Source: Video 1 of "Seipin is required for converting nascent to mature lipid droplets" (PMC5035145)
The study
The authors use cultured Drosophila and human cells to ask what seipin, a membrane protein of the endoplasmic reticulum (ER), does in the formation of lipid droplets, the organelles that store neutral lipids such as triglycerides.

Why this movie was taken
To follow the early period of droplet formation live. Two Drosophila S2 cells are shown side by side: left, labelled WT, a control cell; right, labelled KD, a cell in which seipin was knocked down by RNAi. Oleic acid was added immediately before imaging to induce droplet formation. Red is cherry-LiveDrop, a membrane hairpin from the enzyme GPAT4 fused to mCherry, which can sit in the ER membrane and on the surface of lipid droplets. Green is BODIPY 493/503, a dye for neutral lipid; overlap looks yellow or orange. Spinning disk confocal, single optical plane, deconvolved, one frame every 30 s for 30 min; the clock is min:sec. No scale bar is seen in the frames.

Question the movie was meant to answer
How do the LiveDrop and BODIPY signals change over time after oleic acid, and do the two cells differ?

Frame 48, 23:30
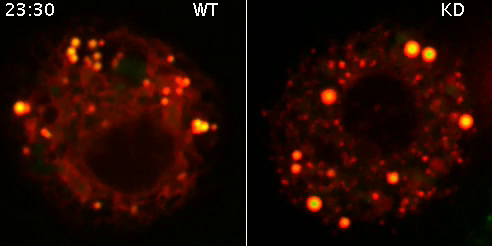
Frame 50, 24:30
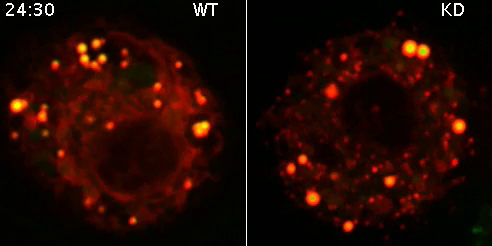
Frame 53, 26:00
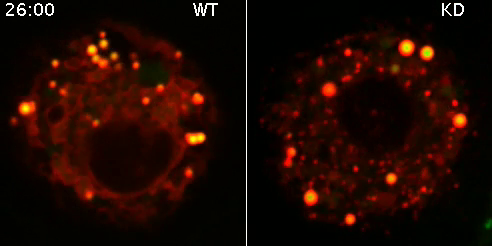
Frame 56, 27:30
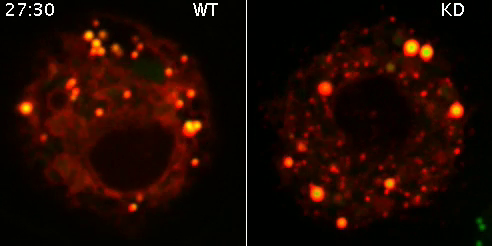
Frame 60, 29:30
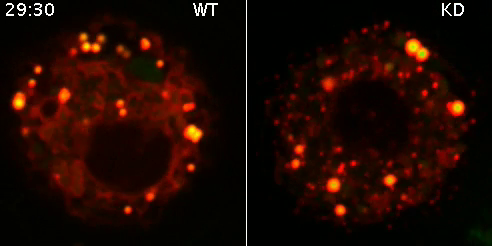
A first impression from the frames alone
A faint LiveDrop punctum persists inside the nuclear profile late in the seipin-knockdown cell. Seen: the close-ups show a dim, compact LiveDrop spot well inside the nuclear outline in most sampled frames from about 23:00 to 29:00. It keeps roughly the same place while cytoplasmic puncta rearrange. No BODIPY core is visible. My earlier notes missed it, and I see no equally lasting spot in the control nucleus. Inference: it could be a nascent nuclear droplet or inner-nuclear-membrane site, or an envelope invagination carrying LiveDrop. From general knowledge, nuclear droplets can form at the inner nuclear membrane in some cells, apparently without needing seipin, so loss of seipin could make such a site easier to see. The simplest alternative is an out-of-focus punctum above or below the nucleus.

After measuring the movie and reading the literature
Membrane-marker dot inside a seipin-depleted cell's nucleus
In one seipin-depleted fly cell a small spot of the droplet marker stays near the middle of the nuclear outline for the last seven minutes of the movie; whether it lies in a fold of the nuclear envelope, above or below the nucleus, or inside it was not tested.

Two things must be said first. The tests that would settle this, a z-stack and a nuclear envelope marker in the same cell, do not exist in the data. And the one test of my preferred reading that I could run, a strand joining the spot to the nuclear rim, came out negative.

What is seen is solid but small. LiveDrop is a membrane hairpin, so the nucleoplasm should be dark. In one seipin-depleted cell a small red spot sits near the middle of the nuclear profile in 15 of 15 frames from 47 to 61, at 13-25 times the local noise, and moves with the nucleus. It is about as narrow as in-plane cytoplasmic puncta and stays in place longer than nearly all dim ones, although with the strictest linking limit its own track also breaks. Three seipin-depleted S2 nuclei were looked at, and one has this dot.

The first reader's contrast with the control is too strong: the control nucleus has a far weaker dot with a faint strand to its rim. The onset is also uncertain. Frames 44-46 show haze, lower sharpness and lower frame similarity, so an existing structure may have moved into the plane.

My leading reading, at about even odds, is a fold or invagination of the envelope carrying LiveDrop. A perinuclear tongue indents this nucleus in earlier frames, and another knockdown cell has a patch in both LiveDrop and the ER-lumen marker, sometimes joined to the rim. That patch is broad, so it is an analogy and not a repeat, and Video 3 shows no lasting dot. A punctum above or below the nucleus fits a single plane that may not be the equator: the profile was larger before onset. A nuclear droplet is not excluded either, since the spot carries a green trace above most dim puncta, near the limit of the compressed file.

The paper text I read does not mention the spot. Figure 2A, this experiment, does not mark it. A control slice in Figure 2 supplement 1B seems to hold a similar dot beside an inward bulge, by eye only. Figures 1 and 3-9 were not opened. The nearest paper opened finds seipin and droplets at the yeast inner nuclear membrane, and the confusion of nuclear droplets with droplets in envelope folds is already described (abstract). What is left as new is one unplaced spot in one cell. Nothing here shows that loss of seipin causes it.

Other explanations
(1) Punctum on the envelope or in cytoplasm above or below the nucleus: about 25%. For: single plane, dim, onset after a focus or posture disturbance, and the nuclear profile at onset (3500-3700 px) is smaller than at frames 40-44 (4160-4580 px), so the plane need not be the equator. Against: width like in-plane puncta, little wandering. (2) Nascent nuclear droplet or inner-membrane site: about 12%. For: confinement, green ratio above the 75th percentile of dim puncta. Against: green near the compression limit, weak analogue in the control, one cell. (3) Nucleolar or nucleoplasmic mCherry aggregate: about 5%; spot is far smaller than a nucleolus. (4) Deconvolution, compression or camera artefact: about 3%; 15 consecutive frames and co-movement speak against it. Other: about 5%.

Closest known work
Nearest opened: PMC6371920 (passages): in yeast the inner nuclear membrane makes nuclear lipid droplets, seipin is found there, and deleting it removes membrane bridges to droplets. Same: seipin and droplets at the nuclear membrane. Differs: yeast mutants, electron microscopy. PMC7663086 (opened, passages): review of seipin and nuclear droplets. Abstract openings only: PMC3849021 (confocal cannot separate nuclear droplets from cytoplasmic ones in an envelope invagination, serial EM used), PMC12084420 (envelope-associated droplets at type II invaginations), PMC10133345 (two types of intranuclear droplet in liver), PMC6349838 and PMC11077042 (oleate-raised nuclear droplets), PMC4349088 and PMC6351838 (nucleoplasmic reticulum in Drosophila). Left as new: only one LiveDrop spot in the nuclear profile of one seipin-RNAi S2 cell, location unproved.

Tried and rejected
Hot pixel: rejected, co-moves with the nucleus. Noise: rejected, z 13-25 in 15 of 15 frames; the control nucleus gives at most z 9 in the 30-61 range printed. Connecting strand to the KD spot: looked for, not found. 'Control has nothing': softened. Clear BODIPY core: not found, trace only. Defocus: disfavoured, not excluded. Never run: z position, lamin/KDEL in this cell, detector on the nuclei of Videos 3 and 4 (judged by eye and by averages), and counts over many cells. First scripts failed on a missing module and were rerun.

